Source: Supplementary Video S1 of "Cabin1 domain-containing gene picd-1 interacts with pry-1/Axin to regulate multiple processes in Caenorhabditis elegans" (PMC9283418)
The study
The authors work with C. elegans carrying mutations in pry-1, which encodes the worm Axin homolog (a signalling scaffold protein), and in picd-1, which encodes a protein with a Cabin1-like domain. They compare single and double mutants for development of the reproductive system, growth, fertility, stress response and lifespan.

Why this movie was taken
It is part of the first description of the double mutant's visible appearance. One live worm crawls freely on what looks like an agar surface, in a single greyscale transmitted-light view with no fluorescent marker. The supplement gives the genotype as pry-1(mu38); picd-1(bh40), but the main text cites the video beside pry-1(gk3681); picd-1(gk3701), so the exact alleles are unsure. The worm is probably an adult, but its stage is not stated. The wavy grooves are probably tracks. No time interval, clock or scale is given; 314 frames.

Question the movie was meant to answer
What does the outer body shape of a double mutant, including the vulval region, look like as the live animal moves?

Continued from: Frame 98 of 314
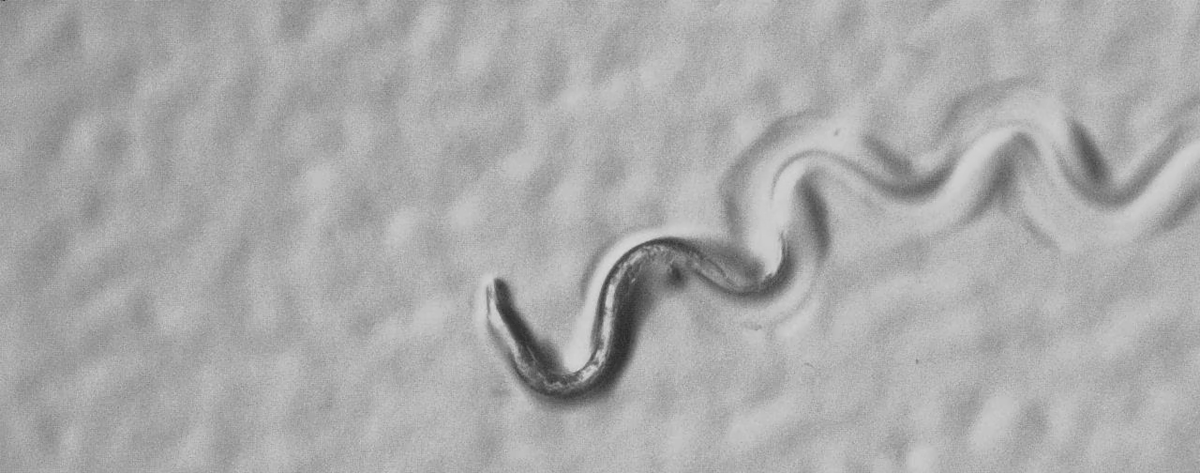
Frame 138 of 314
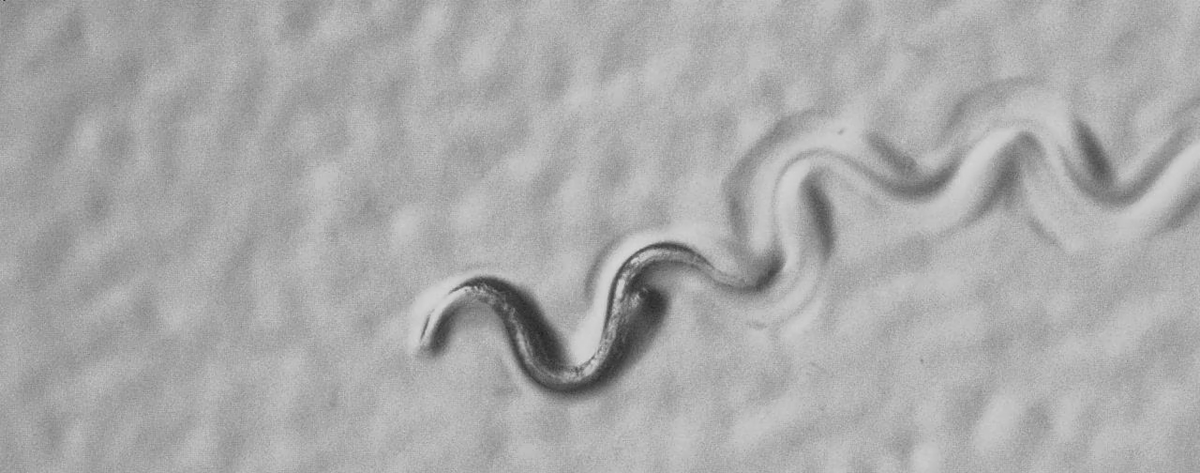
The worm commits to the turn it was only testing: its nose tips back toward the knob-bearing flank, pushes into fresh agar and curls over into a complete new bend. If that flank is ventral, ventral head and neck muscles are probably contracting here. The agar stays still, so the advance is muscle-driven. It slows once the bend has formed, before the nose curls further, while the trunk creeps through its older bends and the tail draws out of the groove. The pause at the last note was therefore brief steering, not failing propulsion.

As the knob moves from the inside of its bend onto the straighter limb ahead, its base comes out of shadow as a refractile, textured bridge joining the trunk to a dark, rounded tip. This supports the view that it only looked detached. Its larger appearance is probably a change of angle and shading, not growth. The continuous base strengthens the case for body-wall tissue, possibly containing deeper tissue, but shows no opening that would distinguish a protruding vulva from a pseudovulva.

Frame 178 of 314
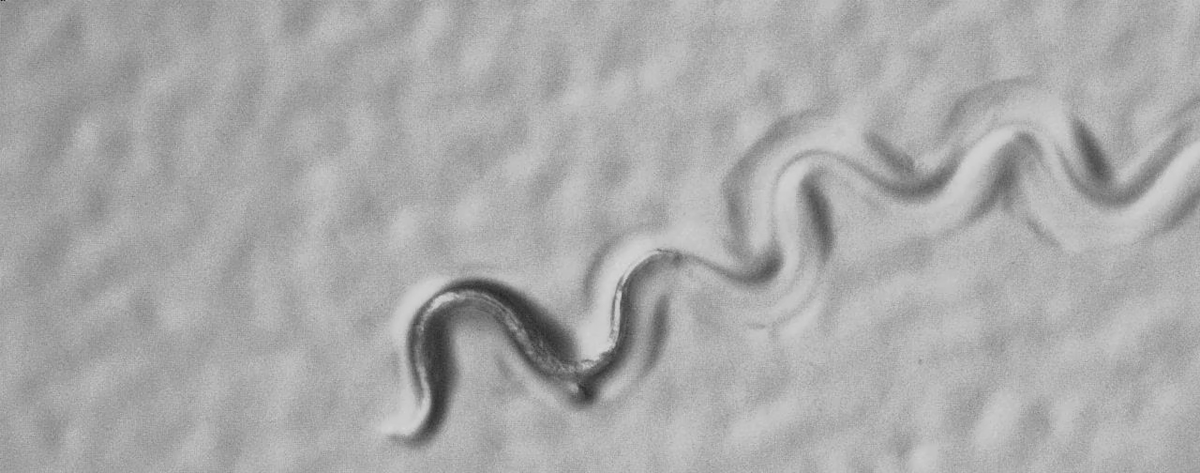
The worm bursts forward and reverses its head steering. The nose first curls further toward the knob-bearing flank, then straightens and tips the other way, beginning an opposite bend. If that flank is ventral, neck muscle activity is probably switching from ventral to dorsal. The agar stays almost still, so body-wall muscles supply the thrust: as the curl is completed, the trunk speeds up about threefold, to roughly 0.7% of body length per frame, and slows somewhat after the nose tips back.

As the knob slides down the straight limb, its rounded base and ring-like refractile tip stand out inside the dark area. The "dark, rounded tip" of my last note was therefore partly shadow or fluid around it. The knob then reaches the outer crest of the next bend and points outward on a short base, again unflattened by stretch. A second furrow remains beside the body behind it, perhaps scraped by the knob, but a fainter line also runs beside the trunk ahead of it, so a fluid film or groove edge explains them as well. Propulsion is not visibly hindered. No vulval opening resolves; the form still fits a single protruding vulva.

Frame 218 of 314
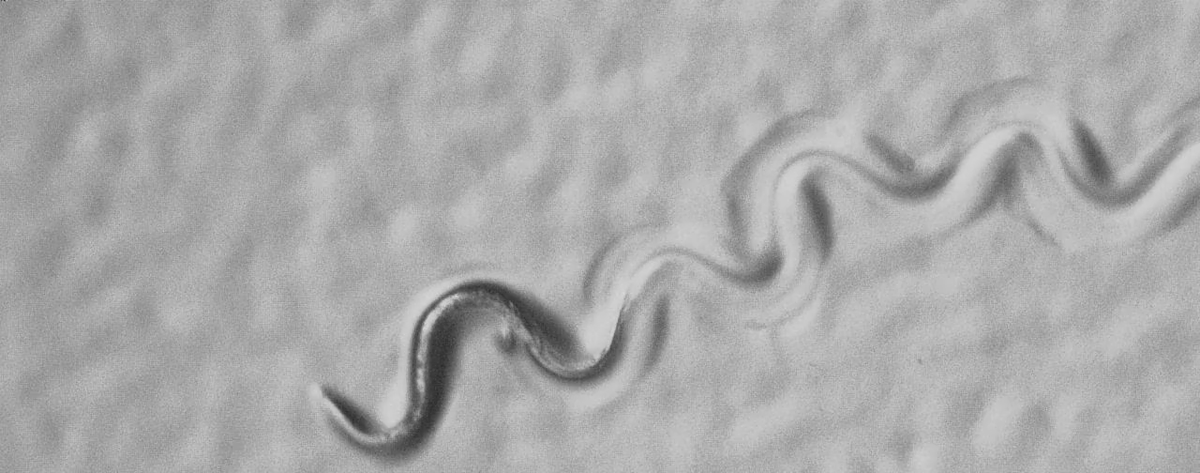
The worm turns head probing into a committed bend away from the knob-bearing flank. The nose hooks, briefly straightens, then hooks again and extends into fresh agar as a full curve. If the knob is vulva-derived and its flank ventral, dorsal head and neck muscles are probably contracting while ventral ones relax. The trunk creeps at first, then advances about two to three times faster through its old bends and draws the tail along the groove, so propulsion resumes without visible hindrance.

The knob slides off its outer crest onto the straight limb, toward the inner side of the next bend. Clear of that crest, its rounded, refractile end sits on a narrower neck, which suggests a stalked body-wall outgrowth. Its new prominence probably comes from angle and shading, not growth.

The faint furrow ahead of the knob stays in place until the knob reaches it, so it was not scraped by the outgrowth and more likely marks a fluid film or groove edge. No vulval opening resolves, but a single bump of this size is what a protruding vulva looks like at low magnification.

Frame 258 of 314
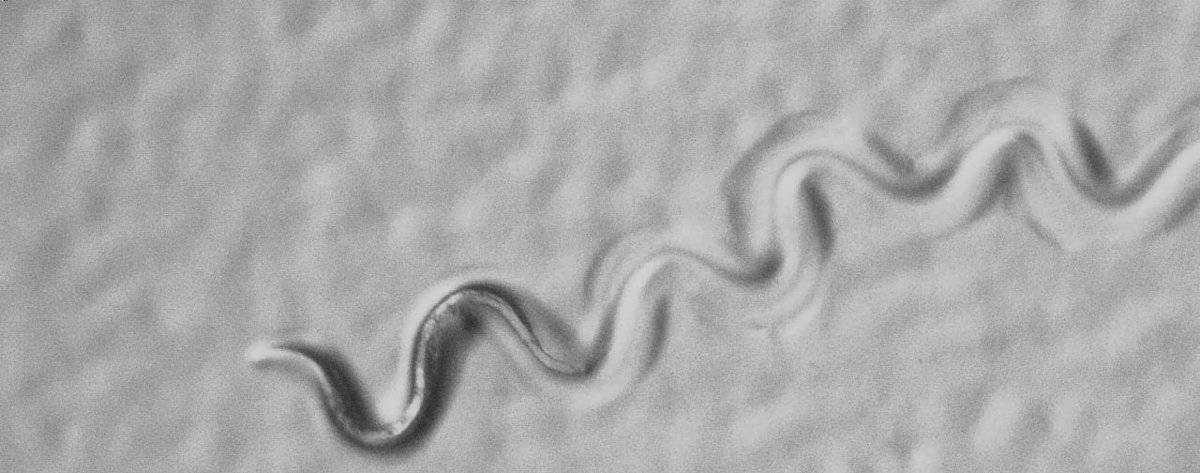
The worm follows its completed bend away from the knob-bearing flank with the opposite one, the ordinary alternation of crawling. Its nose tips toward that flank, briefly straightens back, then tips over again and reaches into fresh agar. If the flank is ventral, head and neck drive is probably alternating between ventral and dorsal muscles before settling on ventral. Trunk advance is quickest early, then drops sharply, picks up briefly and ends in a creep once the tail has left its last upward limb. This again looks like probing before commitment rather than failed propulsion.

The knob slides from the straight limb into the inner side of the crest. Its rounded end sinks into shadow and becomes a dark, blurred spot, but it still travels with the trunk. Its stalked shape can therefore no longer be judged, and neither shrinkage nor flattening is shown. The narrow tail behind it exposes a faint line beside the body, which could be the knob's drag mark or the edge of a groove pressed by the wider trunk. No second outgrowth or vulval opening resolves, which still fits one protruding vulva better than several pseudovulvae.

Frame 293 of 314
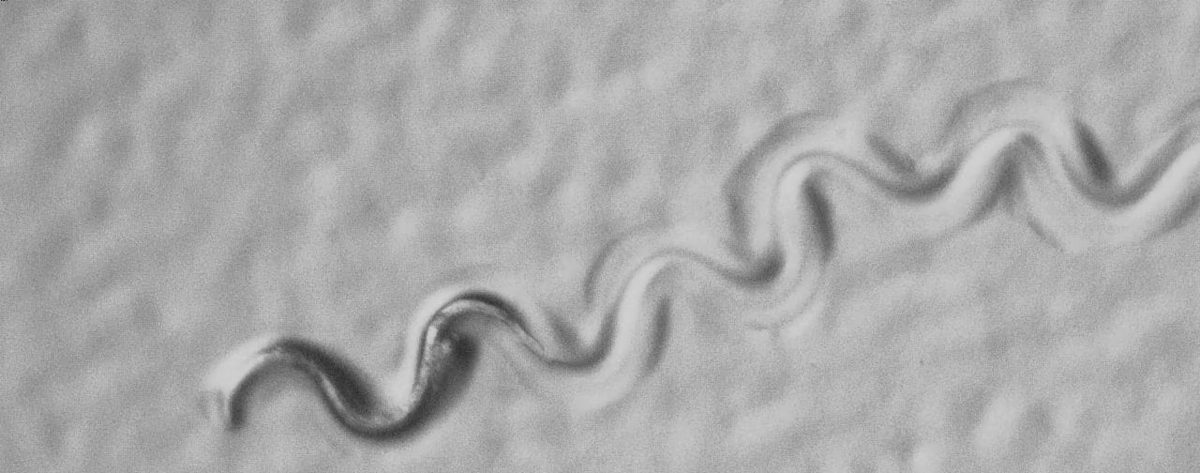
The worm completes the turn it had begun toward the knob-bearing flank. Its nose curls over, briefly tips back outward, then hooks more tightly, turning a shallow reach into a full front bend in fresh agar. If that flank is ventral, ventral head and neck muscles are probably dominating, with a short dorsal interruption typical of foraging movements in other worms. The doubled edge beside the nose is probably fast-motion blur or a fresh imprint, not an anatomical feature. The agar stays almost still while the trunk follows at a slow, even pace and the tail withdraws further along the groove, so propulsion continues.

The knob edges forward on the inner side of its crest, and by the end a refractile, textured patch reappears between trunk and dark spot. This matches the bridge seen when it left an earlier inner bend, so the outgrowth was probably hidden by shadow rather than flattened. Repeated emergence with the same form supports permanent, attached body-wall tissue, as expected of a protruding vulva, though no vulval opening resolves.

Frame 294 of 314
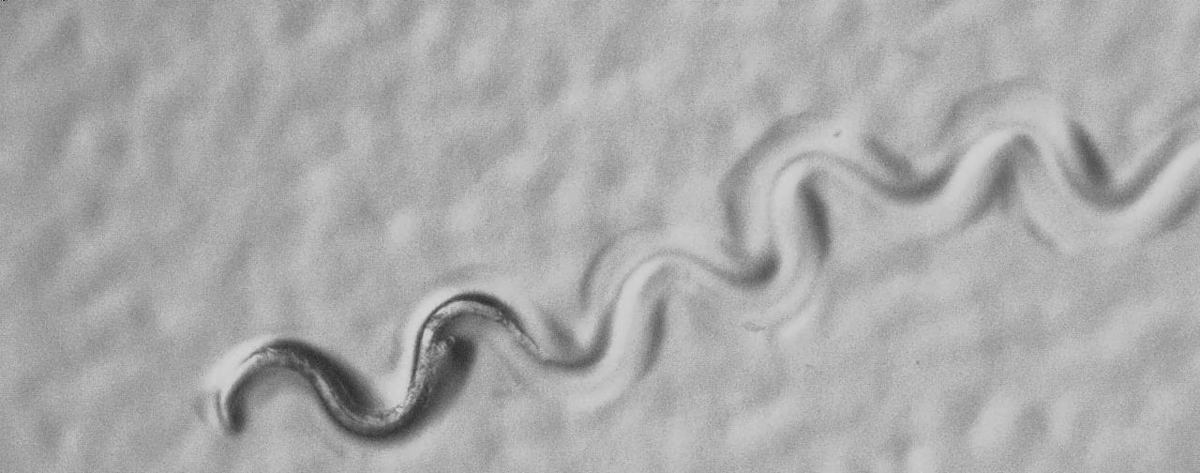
The worm shows no resolvable new stroke over this single step: the front hook, trunk bends and tail keep their places in the groove, and animal and agar share only a slight shift. The gain is sharper anatomy, not a change in the animal.

On the inner side of its bend, the outgrowth now resolves as a textured bridge running from the trunk to a small, rounded, refractile end with curved edges, and the dark spot lies around and beyond it. The dark spot is therefore probably mostly shadow or fluid, and the patch I placed between trunk and spot is the outgrowth itself. The same ring-like end was visible when the knob passed earlier bends, so it is a lasting part of the structure. Its texture resembles the neighbouring granular trunk, so it may contain tissue beneath the cuticle, though refraction could mimic this. The curved edges could be cuticle folds, perhaps around everted vulval lips, but they do not show a vulval opening.

The doubled edge beside the nose persists in the sharper image, favouring an agar imprint over motion blur.

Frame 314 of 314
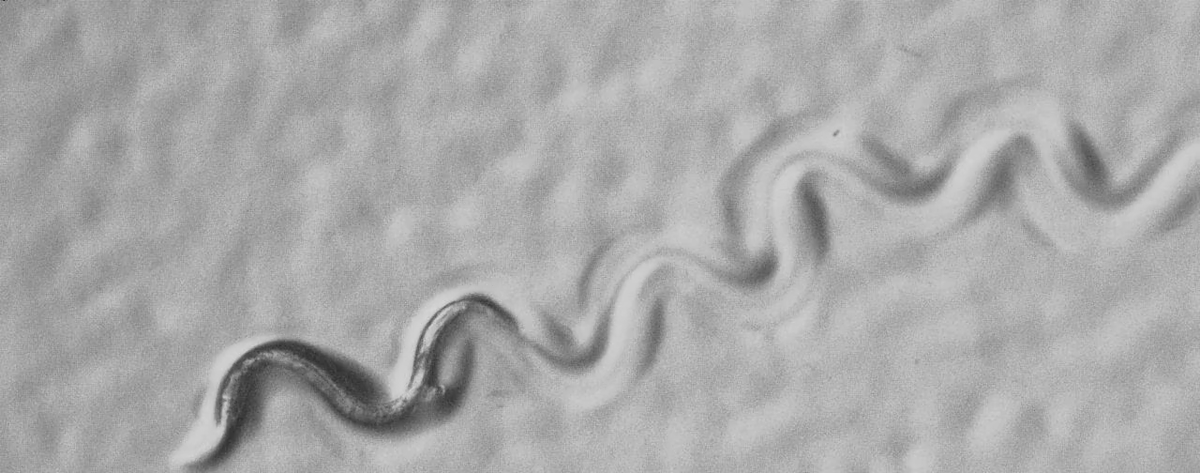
The worm opens the tight front hook and begins the opposite bend. Its nose first stays curled, then straightens and tips away from the knob-bearing flank, reaching into fresh agar at the edge of view. If that flank is ventral, head and neck drive is probably switching from ventral to dorsal muscles. The agar moves little while trunk and tail follow steadily, so the advance is muscle-driven.

The outgrowth slides out of the inner bend onto the straighter limb ahead. Its small, refractile, slightly lobed end again projects from the flank, while a dark furrow left behind it separates from the body, supporting shadow or fluid as the source of much of the darkness. The body behind it is slender, and it still lies about two-thirds of the way to the tail. This animal therefore crawls in coordination with one persistent outgrowth, best read as the protruding vulva named in the recording's title. Its far-back position is unusual, and with no vulval opening resolved an ectopic pseudovulva cannot be excluded from these frames; nor can one animal show what *picd-1* loss contributes.

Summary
*C. elegans* crawls by contracting body-wall muscles alternately on opposite sides. Bends travel tailward and push against the agar groove, while internal pressure keeps the cuticle taut. This *pry-1; picd-1* double mutant crawls forward throughout, with no reversal. No time interval is given, so times are frame numbers.

By about frame 27 a refractile knob is distinct on one flank, behind mid-body. Between frames 55 and 79, sudden shifts shared by worm and groove are agar displacement, with slower muscle-driven slip between them. The head straightens and probes by frame 98, then commits to a bend by 138. Opposite bends follow by 178–218, 258–293 and 314. Later trunk advance is uneven: near frames 155–165 and 206–230 it reaches about 0.7% of body length per frame, several times faster than in the slow stretches of head probing.

The knob rides through inner bends, straight stretches and outer crests without lasting flattening. Its disappearance into shadow near frame 258 and return by 293–294 reflect visibility, not regrowth. It is therefore best explained as permanent body-wall tissue. No rupture or leakage is visible.

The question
The animal has a tapered, slender body with one prominent outgrowth on one flank, projecting nearly as far as the adjacent body is wide, and a narrower body behind it. The supplement titles the recording an enhanced protruding vulva, and a single prominent bump is what is scored as that phenotype, as opposed to the several bumps of a multivulva animal (PMC9210326). Frames 77, 79 and 178 show its projection best; frames 27–50, 153, 294 and 314 show its rounded base and ring-like, refractile end. Traced along the body it lies about two-thirds of the way from head to tail, farther back than a normal vulva. That does not by itself favour a pseudovulva, because ectopic induction in *pry-1(mu38)* falls mainly on the most anterior precursor, P3.p, and less often on P8.p (PMC9210326). No vulval opening is resolved, so the frames alone cannot prove which it is. One animal without wild-type or *pry-1* controls cannot show that *picd-1* loss enhances the protrusion.

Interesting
1. Only one outgrowth is convincing, and no other vulva is identifiable at mid-body. The knob is probably the main vulva, pushed outward and set back, perhaps because the posterior body is short; a posterior ectopic vulva is less likely. Confidence is high for one knob, moderate for its identity. Differential interference contrast (DIC) imaging with vulval-fate and cell-junction markers could test it. The paper's companion DIC video of a *picd-1* single mutant shows a low bulge with a visible vulval slit and retained embryos, the detail missing here.

2. The trunk holds granular contents up to about the knob, then narrows. The posterior gonad arm could be short or empty, although normal tail taper, viewing angle or young age could explain this. Confidence is low. DIC or DAPI staining of staged double mutants, single mutants and wild type would help.

3. Faint furrows run beside the groove, including behind the knob at frames 178 and 314. The outgrowth may drag on the agar, but a similar furrow ahead of it suggests groove edges or fluid. Confidence is low for drag, although coordinated crawling is clear. Tracking speed and fresh grooves in mutants with and without knobs, alongside wild type, could separate these explanations.

